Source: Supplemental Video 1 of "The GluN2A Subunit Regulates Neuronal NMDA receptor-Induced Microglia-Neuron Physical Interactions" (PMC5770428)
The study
The authors use two-photon imaging of acute mouse brain slices to study physical interactions between microglia and neurons when neuronal NMDA receptors are activated, and use drugs to ask what part the receptor's GluN2A and GluN2B subunits play.

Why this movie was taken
It compares two subunit blockers during NMDA treatment. Slices are from the hippocampus of CX3CR1-GFP/+ mice, in which microglia express GFP (green); neurons are not labelled. Left panel: ifenprodil ("Ifen", 3 µM in the text), a GluN2B antagonist. Right panel: NVPAAM007 ("NVP", 0.4 µM in the text), a GluN2A antagonist. Each frame is a projection of a z-stack. The first 10 min are before NMDA; NMDA (30 µM) is then present with the antagonist for 15 min, and the labels read "Ifen + NMDA" and "NVP + NMDA". The printed clock runs from 00:00 to 00:25 (hours:minutes), 26 frames, about 1 min apart. Scale bar 25 µm.

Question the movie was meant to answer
Do the microglia or their processes change after NMDA is added, and do the two panels differ?

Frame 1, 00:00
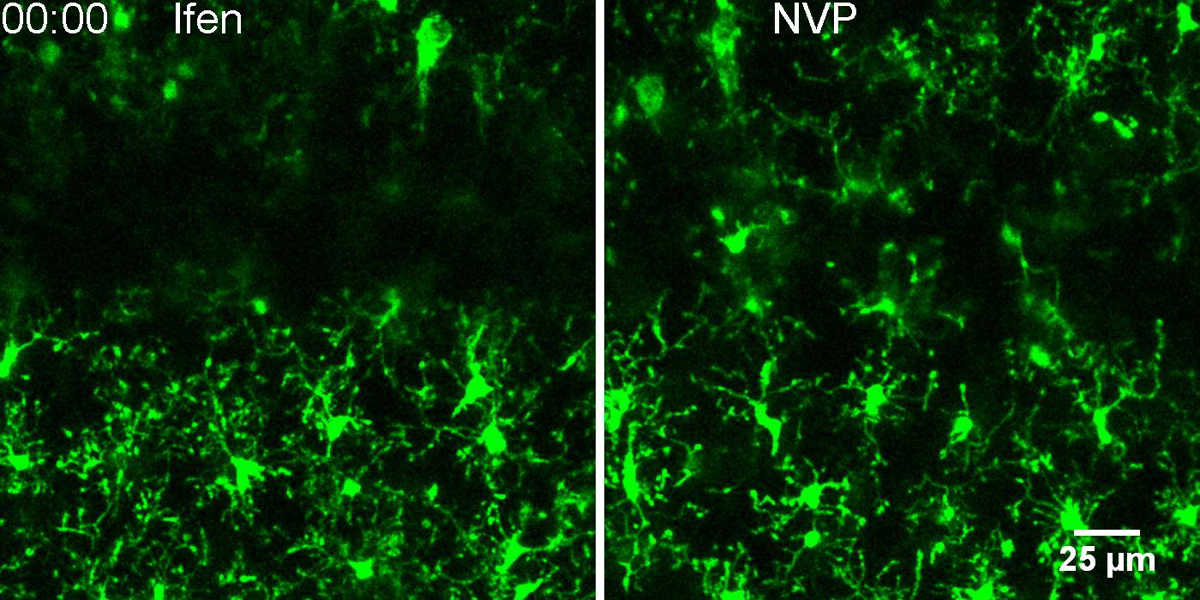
Microglia, the brain's resident immune cells, fill this slice of hippocampus. Each holds a small soma in place while its branched processes, driven by actin, continually extend and retract to sample nearby synapses and neurons. The neurons are unlabelled, so they appear only as dark space. The nearly process-free band in the ifenprodil slice is probably packed neuronal cell bodies, the pyramidal layer, where microglial arbors are sparse.

The experiment probes a signal passing from neuron to microglia. In other slice work, NMDA opens neuronal receptors, calcium enters, and the neurons release ATP, which microglia sense through P2Y12 receptors and follow by extending processes. Ifenprodil should leave GluN2A-containing receptors free to start this chain, while NVP should favour GluN2B-containing ones, although its selectivity is modest.

NMDA is not yet present, so this is the baseline. In both slices the microglia are ramified, with compact somata and thin, branching, beaded-looking processes; some of the beads are probably branches cut by the z-stack's limits. No widespread rounding or gathering of processes suggests a strong injury response. The arbors look denser below the dark band in the ifenprodil slice than in the NVP slice, so each panel must be compared with its own start. A single frame cannot show motility.

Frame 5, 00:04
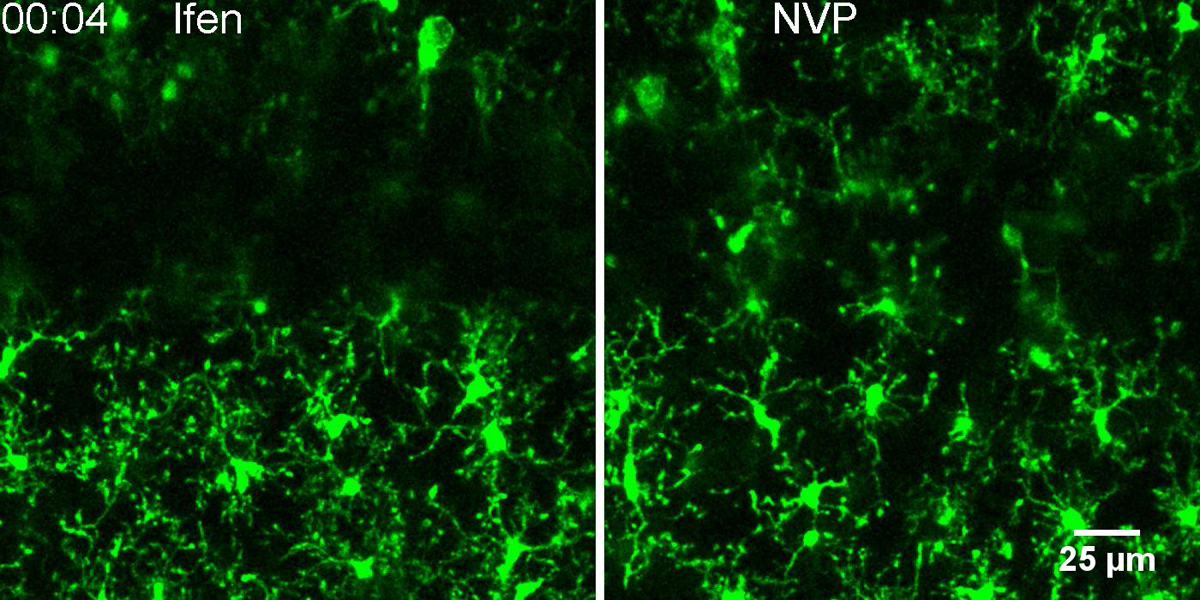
In both slices the microglia are surveying: somata hold their positions while the fine branches keep being rebuilt, with no shared direction. In the ifenprodil slice, the cell bordering the process-poor band keeps its main branch, but over these four minutes the far end reaches further and a bulb hanging from it changes shape and position. In the NVP slice, the arbors keep their main trunks while side twigs shift, and one microglion higher in the tissue changes from a compact, side-branched outline to a more elongated one with a thick process.

Local actin assembly and disassembly at the tips probably drives this, since gains and losses sit side by side. The labels suggest each antagonist is already present, so neither visibly stops surveillance. That fits other work in which resting motility depends largely on the microglial potassium channel THIK-1, whereas P2Y12 steers directed outgrowth. Whether either drug alters the rate cannot be judged without an untreated control.

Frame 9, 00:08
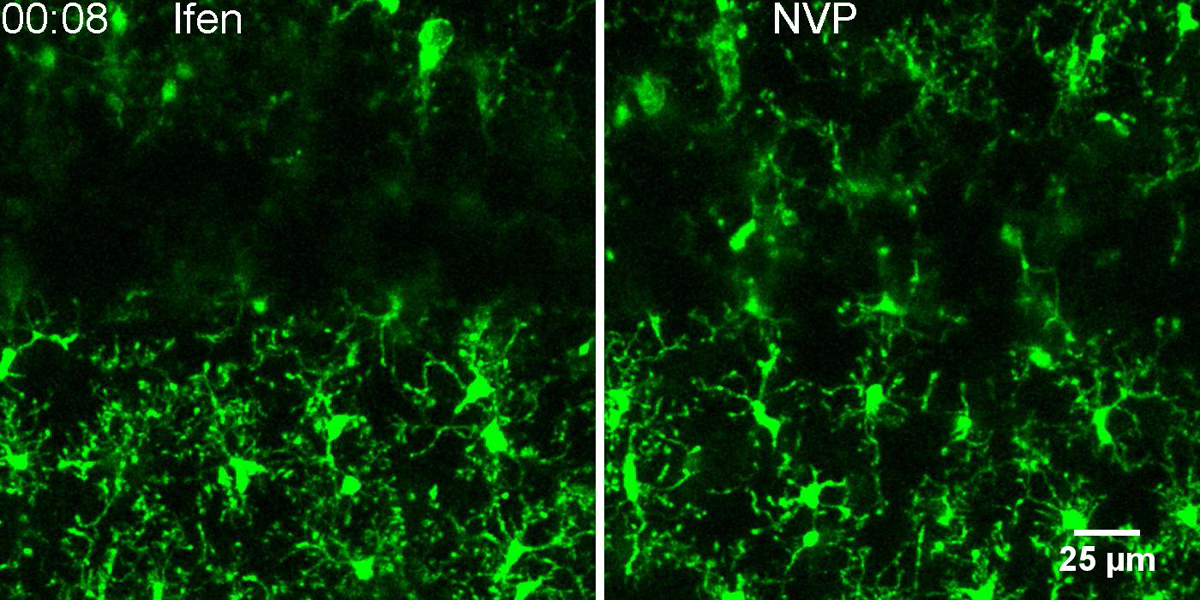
Surveillance continues in both slices before NMDA, with processes retracting and extending within the same cell while the somata stay put. In the ifenprodil slice, the microglion bordering the process-poor band reverses its earlier reach: the thin, beaded far end of its main branch shortens and thickens into a stubby fork. Meanwhile a short process stands out beside its soma, and hair-thin twigs become clearer toward the band. A small focus shift could help reveal those twigs, but would not easily explain the thickened fork. In the NVP slice, a Y-shaped process tip draws in stepwise to a blunt, compact end, while nearby trunks barely change.

Retraction probably pulls membrane and cytoplasm back into the branch, swelling its end, while actin-rich filopodia probe elsewhere. In other work, such fine filopodia and thicker branches are regulated separately. Neither slice shows processes converging, so thickened tips and reversals within minutes are part of the baseline against which any NMDA response must be judged.

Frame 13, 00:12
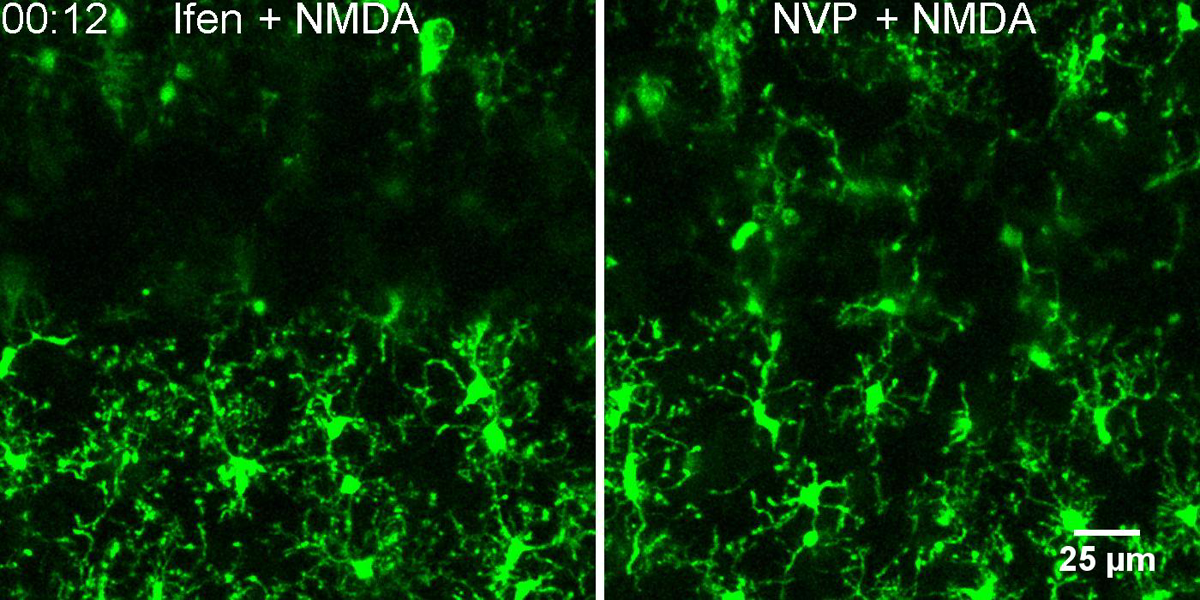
NMDA has been in the bath for about two minutes, and neither slice shows a clear switch from local surveillance to coordinated process outgrowth. In the ifenprodil slice, the microglion bordering the process-poor band resolves its forked tip into one thick, tapered branch, while the short process beside its soma draws back. Deeper in that slice, another microglion shows a clearer trunk rising from its soma toward the band. In the NVP slice, a cell near the sparse zone shows more side processes, while its neighbours largely keep their main trunks.

These changes resemble the baseline remodelling, so they cannot yet be assigned to NMDA. The neurons may already be taking in calcium, but the drug must first penetrate the slice, and any released ATP must then build up enough to guide microglial actin. NMDA can also swell neurons and shift the tissue slightly in depth, making some branches look clearer without growth. A subunit difference is not yet evident.

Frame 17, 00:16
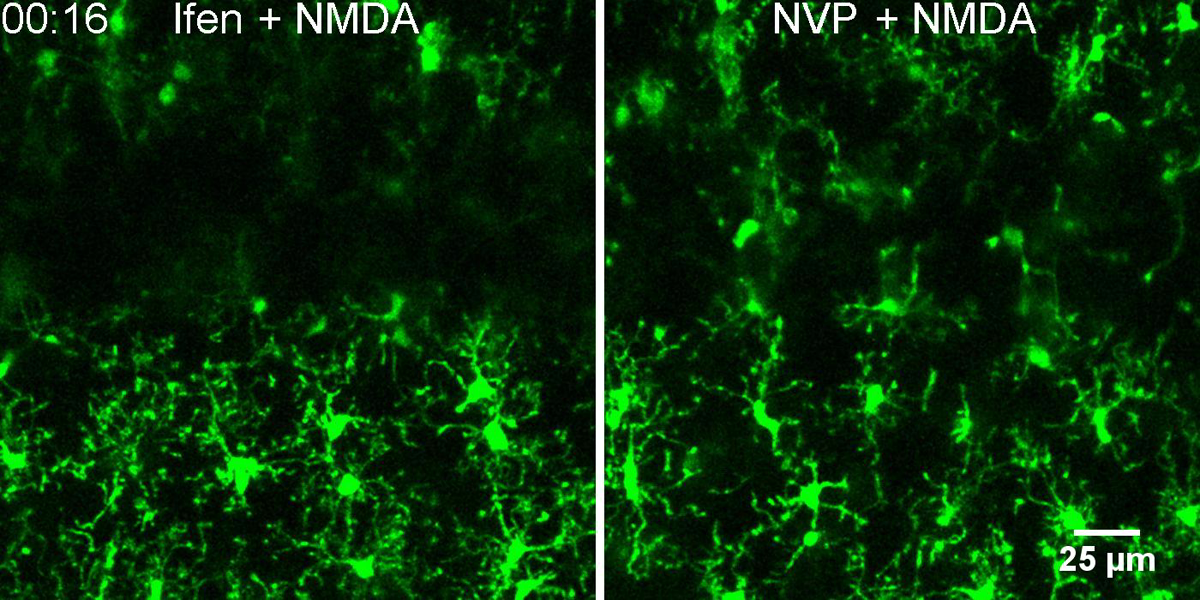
Six minutes into NMDA, microglia in the ifenprodil slice have not yet put out more processes: the number of bright branch tips and the area the branches cover both stay close to their pre-NMDA levels. The star-shaped microglion deeper in the tissue keeps long, thin processes running sideways to its neighbour. Fainter ones followed the same path before NMDA, so they are more likely survey branches than a response.

What does begin, from about 00:14, is displacement. The microglion bordering the process-poor band shortens its thick branch stepwise to a small remnant, but its soma also loses more than a third of its brightness and a small rounded body at the band's margin fades. Meanwhile two small somata with fine branches come into view just below the band, so new twigs there belong at least partly to arriving cells. Somata leaving and arriving within two or three minutes fit tissue moving in depth, probably because neurons swell as ions and water follow NMDA receptor opening, although slice drift could add to it.

In the NVP slice, no such exchange of somata is seen. A microglion in the sparse zone shows clearer side processes and an upright process now joined to its soma, while most neighbouring trunks hold their layout. A subunit difference in outgrowth is not yet evident.

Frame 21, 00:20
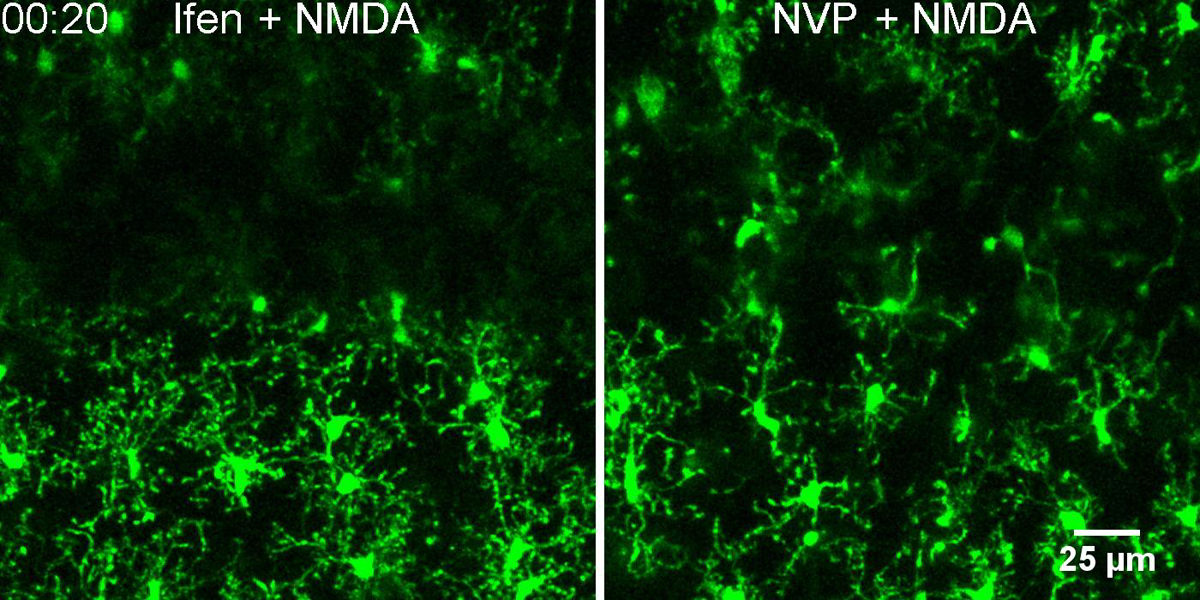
Ten minutes into NMDA, microglia in the ifenprodil slice have begun to put out new twigs. From 00:18 their arbors grow finer and bushier, with many short branches ending in bulbous tips. Around three cells whose somata keep their brightness, including the star-shaped one, branches cover about 15 to 25% more area than four minutes earlier, so depth change alone does not easily explain the gain. It fits actin-driven branching and outgrowth toward ATP, probably released by neurons whose GluN2A-containing receptors remain available. In other work, NMDA-triggered extension involves processes broadly and depends on microglial P2Y12 (PMC5237828), and NMDA alone makes CA1 arbors bush out similarly in another recording from this study.

Displacement continues alongside. The densest tuft radiates from an elongated soma that sharpens during these minutes, so part of it is an arriving cell. The bright soma beyond the band dims steadily, and the cell at the band's edge loses its sideways branch while its soma fades further.

In the NVP slice, twigs turn over on largely unchanged trunks, with no net gain in tips or coverage. One beaded process still curves around a dark space about 20 µm across, as it did before NMDA. It may border a neuronal soma, but it is not a sign of a response.

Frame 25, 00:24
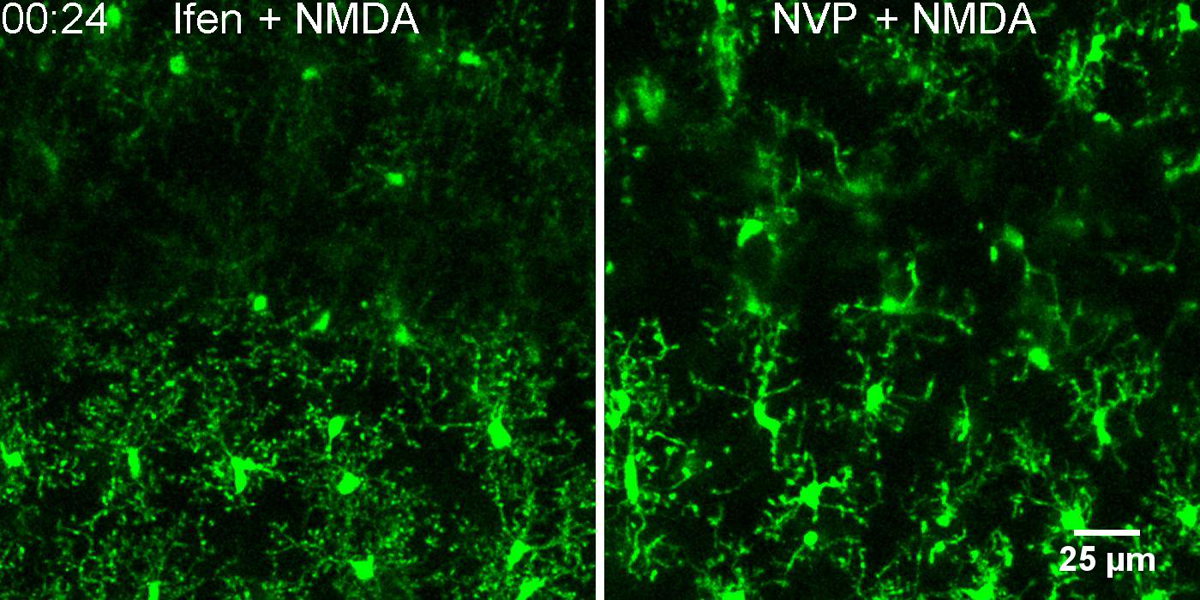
Fourteen minutes into NMDA, microglia in the ifenprodil slice have turned from bushy arbors into a wide scatter of fine puncta, and puncta now enter the process-poor band. Tip numbers in the arbor zone peak near 00:22, about a fifth above the start, while visible thick branches fall by about 40% over the four minutes. In the band, bright spots rise from about a dozen to about fifty, including in places away from any soma. These are probably tips of newly extended processes entering the layer of neuronal cell bodies: in NMDA-only CA1 recordings from the same study, arbors also bush out first and fine processes appear in this layer some minutes later.

The trunk loss is different, because thick branches are largely preserved in those recordings. Displacement in depth probably explains much of it, although thin processes could also be beading. The upper of two adjacent somata dims and is nearly gone within about three minutes, a body at the band's margin fades too, and another soma inside the band sharpens with a halo of fine processes. Microglial somata rarely move that fast, so the tissue is probably swelling as ions and water enter NMDA-stimulated neurons.

In the NVP slice, somata and most trunks hold their places while side twigs turn over. The arched process still follows one side of the soma-sized dark space, though the opposite rim becomes less clear and a fine process reaches into it. The slices now differ clearly.

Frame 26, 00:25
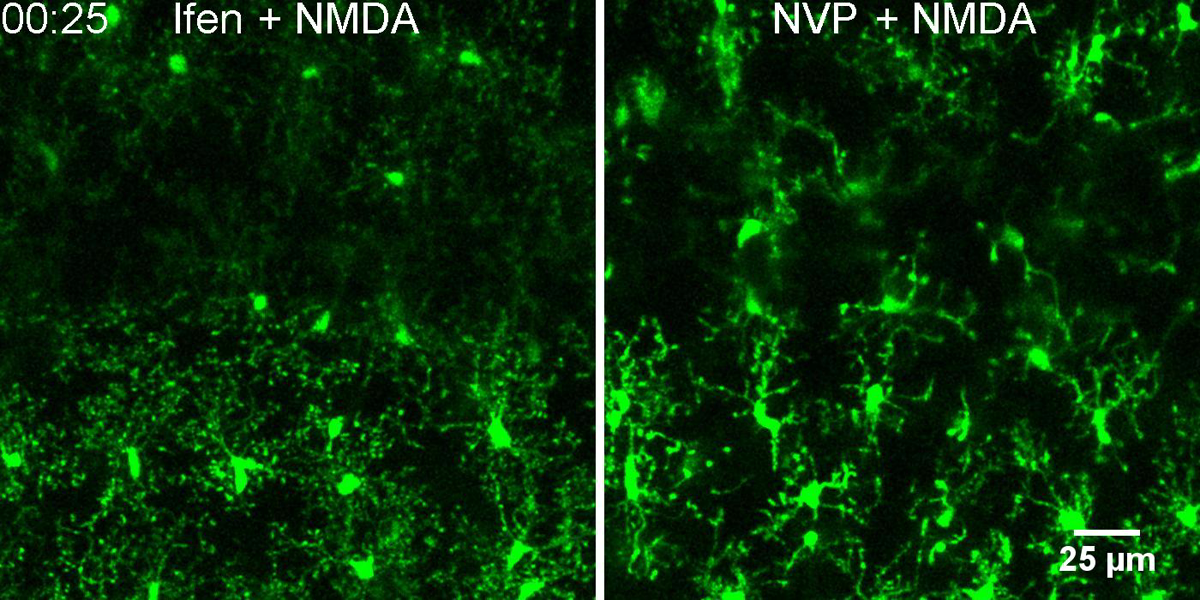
Fifteen minutes into NMDA, microglia in the NVP slice are still surveying actively: somata and main trunks stay put while individual branches are rebuilt within a minute. One microglion's thick upright process becomes a thin strand with separate bulbs, while its sideways branches largely persist. A neighbour with a curved soma loses the bent foot of its lower process, leaving a straighter one, and carries more beaded side branches along its upper process. Local actin turnover and cytoplasm shifting along the branches could produce these changes, so GluN2A blockade has not immobilised these cells.

In the ifenprodil slice, the puncta persist both among the arbors and in the process-poor band, but those in the arbor zone thin by nearly a tenth in this minute and remaining thick branches fade further. One soma that had held steady is also dimming, so displacement in depth is still under way. The contrast between slices fits GluN2A-containing receptors driving the neuron-to-microglia signal, probably through ATP. It does not prove it: the slices started with different arbor densities, swelling probably contributed, and NVP is only about tenfold more potent at GluN2A than at GluN2B and separates them best near 0.1 µM (PMC5084684), so at 0.4 µM it may block some GluN2B too.

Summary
Microglia survey the hippocampus by continually rebuilding fine processes, while somata mostly stay put. NMDA receptor activation in neurons can trigger broad process extension that depends on microglial P2Y12 (PMC5237828), probably through ATP. Neither neuronal activity nor ATP was measured here.

From 00:00 to 00:08, before NMDA, processes extended and retracted in both slices without a shared direction. At 00:12 neither slice had clearly changed. In the ifenprodil slice, somata began to fade or come into view from about 00:14, a sign of displacement in depth, but at 00:16 there was still no net gain of processes. From 00:18, eight minutes into NMDA, arbors grew bushier, and bright tips peaked near 00:22 about a fifth above the start. From about 00:21 puncta also entered the process-poor band. By 00:24 to 00:25 many trunks were no longer visible, leaving scattered puncta.

In the NVP slice, most somata and trunks stayed recognisable to 00:25, and tip number and branch coverage stayed close to baseline. Branches still turned over, and one cell in the sparse zone gained clearer side and upright processes.

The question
The movie answers this largely yes for a difference between panels. With ifenprodil, microglial arbors change widely after NMDA: compare 00:08 with 00:20 and 00:25, as branched arbors become tufts and then scattered puncta that reach into the band. With NVP, 00:08 and 00:25 share most cells and trunks, with only local remodelling like that before NMDA. In other recordings from the same study, NMDA alone in CA1 gives the same sequence as ifenprodil, bushier arbors first and processes among the neuronal cell bodies some minutes later. The response therefore survives GluN2B blockade and is not seen under NVP, which fits GluN2A-containing receptors carrying the neuron-to-microglia signal.

It cannot establish that alone. The ifenprodil slice shifted in depth, starting densities differed, and there is one slice per drug. NVP is only about tenfold more potent at GluN2A than GluN2B (PMC5084684), so at 0.4 µM it may block both. With neurons unlabelled, physical contacts cannot be scored.

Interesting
1. Puncta appear inside the ifenprodil slice's process-poor band, from about ten bright spots before 00:20 to about fifty at 00:25. Microglia are probably sending fine processes among neuronal somata, as in the NMDA-only recordings, though swelling also brought another depth into view. I am moderately confident in outgrowth. A neuronal label, deeper stacks with drift correction and P2Y12 blockade would separate these.

2. Displacement is greater with ifenprodil: the bright soma beyond the band, present at 00:08, is lost by 00:25, and another appears within the band. GluN2A-containing receptors may drive more ion and water entry, although a slow drift was already present before NMDA. In one NMDA-only recording tips multiplied while no tracked soma was lost, so outgrowth does not require such displacement. I am fairly sure of displacement, unsure of its cause. Dye-filled neurons, replicate slices and vehicle controls would test it.

3. Under NVP, a microglion in the sparse zone gains upright and side processes between 00:08 and 00:20 and largely keeps them to 00:25, although the upright one thins to beads in the last minute. This could be residual NMDA signalling or ordinary surveillance; with no net gain across the slice, surveillance seems likelier. I am moderately sure of the change, unsure of its cause. Combining both antagonists, or deleting neuronal GluN2A, would help.

